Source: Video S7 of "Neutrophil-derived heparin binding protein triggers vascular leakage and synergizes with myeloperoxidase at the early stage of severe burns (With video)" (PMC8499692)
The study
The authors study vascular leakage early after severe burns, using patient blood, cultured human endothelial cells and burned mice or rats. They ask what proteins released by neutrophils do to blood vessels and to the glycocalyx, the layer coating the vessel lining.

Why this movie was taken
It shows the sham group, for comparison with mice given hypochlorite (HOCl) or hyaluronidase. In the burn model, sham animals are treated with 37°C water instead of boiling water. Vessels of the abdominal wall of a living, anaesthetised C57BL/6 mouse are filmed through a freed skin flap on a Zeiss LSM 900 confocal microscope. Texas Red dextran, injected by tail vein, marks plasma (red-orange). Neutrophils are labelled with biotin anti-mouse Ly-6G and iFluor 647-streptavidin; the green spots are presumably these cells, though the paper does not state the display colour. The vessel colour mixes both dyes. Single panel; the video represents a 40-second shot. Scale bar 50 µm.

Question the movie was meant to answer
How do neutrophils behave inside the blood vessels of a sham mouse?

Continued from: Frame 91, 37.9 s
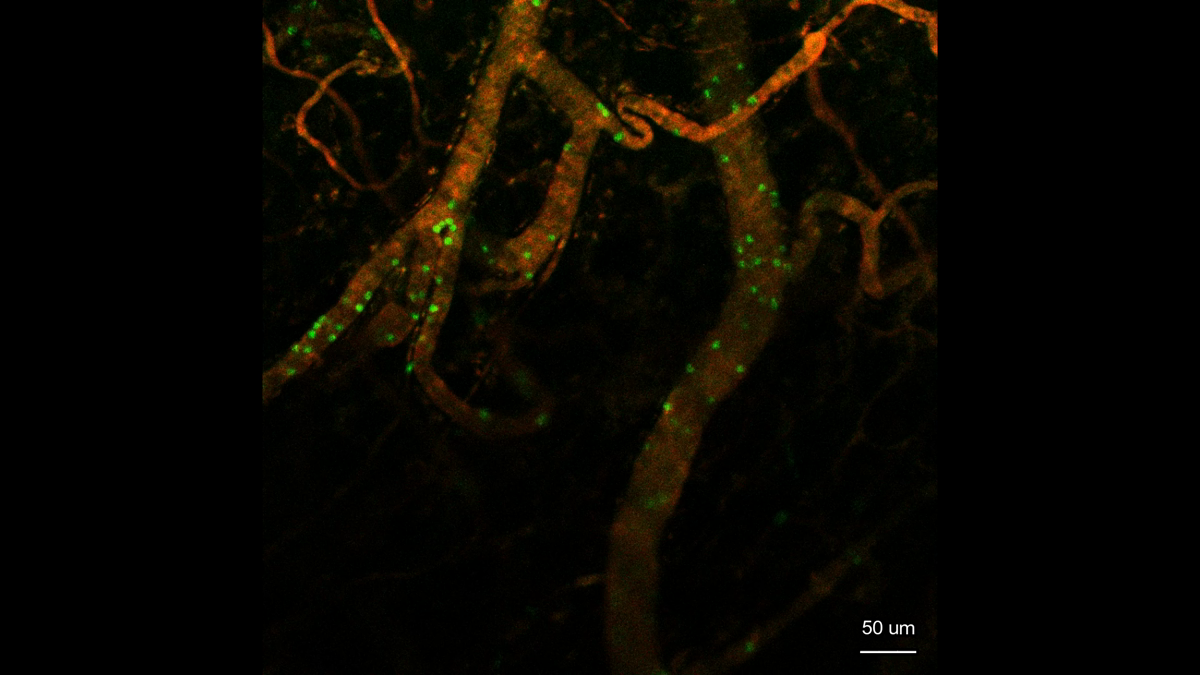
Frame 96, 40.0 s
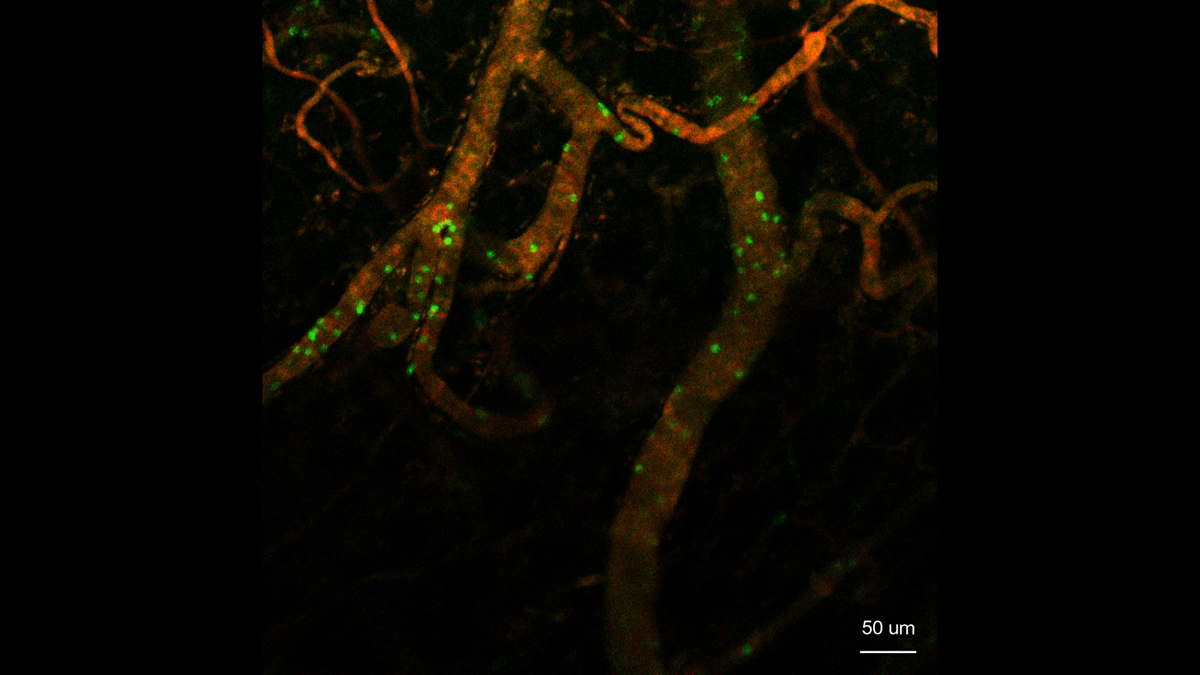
The sham neutrophils are still rolling past a minority that hold, and one probably shows how abruptly the hold can loosen. In the curved branch, a Ly-6G-labelled cell near the wall seems to jump about 40 µm toward the fork, while two behind it creep 7-8 µm and the lower-edge and older wall cells stay put. If paired correctly, it probably lost most of its selectin tethers and then slowed again. The cell high in the trunk has gone from view, consistent with upward outflow.

In the outgoing limb, a follower closes about 9 µm onto a held cell, so a pausing cell again becomes the seed of a group. The five junction cells and the loop-mouth cells hold. In the wide vessel, cells near the side-branch mouth shift 9 µm or less, while farther along one covers about 21 µm and a bright wall cell is gone.

Dextran stays confined and no neutrophil visibly exits. Because images refresh slowly, free-flowing neutrophils may be missed, so this does not measure the rolling fraction.

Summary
In this sham mouse, neutrophils roll individually along the walls of wide, probably venular, vessels while plasma stays inside. Uneven movement, with some cells slipping as neighbours hold, fits short-lived adhesive bonds, probably selectins with occasional integrin arrest, though neither was labelled. Rolling is visible by 2.1 s, often at about 3-10 µm/s, slower than the roughly 33 µm/s of P-selectin rolling in exteriorized mouse muscle (PMC3102115); faster rollers would be hard to match between images about 2 s apart. In the wide vessel, a row of four cells at 10.5 s staggers by 12.6 s, and a fresh group gathers by 21.1 s and has spread along the vessel by 29.5 s. A cell that paused at the curved branch's corner from 10.5 s slips free by 18.9 s, whereas two cells at the tight loop's mouth shift only about 10 µm between 14.7 and 21.1 s and then hold. From about 21 s, cells leaving the curved branch take both directions along the trunk, so the early simple converging picture was incomplete. Around the junction's dark gap, a cluster builds to about five cells and settles from 33.7 to 40.0 s. A few wall cells hold throughout. Texas Red dextran shows no new leak: its signal beside the vessels stays about 10% of that inside.

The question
Most neutrophils roll slowly and in bursts, a minority hold for seconds to the whole shot, and none visibly crosses the wall. About 30-40% of labelled cells stay within 2 µm from one image to the next, and 16-20% of positions are still occupied 19 s later. By the same measure, the companion movies give about 92-98% and 86-93% after HOCl, but only about 50% and 25% after hyaluronidase, each from one field. Sham therefore means little visible leak and mostly mobile cells, not absence of adhesion. Passing of held cells is clearest at 6.3-10.5 s and 35.8-40.0 s. Fast-flowing cells may be missed and crowded cells are hard to pair, so rolling fraction and top speed remain unknown. Forty seconds cannot exclude transmigration, and flap preparation may raise adhesion, as surgery alone induces P-selectin rolling in mouse muscle (PMC4396399).

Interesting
1. Neutrophils ring a dark gap at the junction (clearest 29.5-40.0 s). It may be a tissue post between limbs, with slow flow favouring capture, or a dextran-excluding aggregate. The arrangement is clear, its cause uncertain. Z-stacks with CD31 and platelet CD41, plus flow mapping, would separate these.

2. The same spots hold cells from 0.0 to 40.0 s: one at the loop mouth, two on the curved branch (wall and lower edge), one just above the junction and one at the bend of the looping branch. Local adhesion-molecule patches or thin glycocalyx could explain this. I am fairly sure of the holding but not of the cause. Longer filming with ICAM-1, P-selectin and glycocalyx labels, and selectin- or integrin-blocking antibodies, would test it.

3. Beside the thin looping capillaries, successive neutrophils follow one unlit path at about 5-6 µm/s (10.5-16.8, 21.1-29.5 and 31.6-40.0 s), so it is probably a poorly filled vessel, not tissue. By contrast, a dim spot between the wide vessel and the tissue-edge vessel stays put throughout, outside any visible lumen. It could be an earlier emigrated neutrophil, a cell in an unfilled capillary, or autofluorescence; confidence is low. Z-stacks, an unstained control and a neutrophil reporter mouse would help.

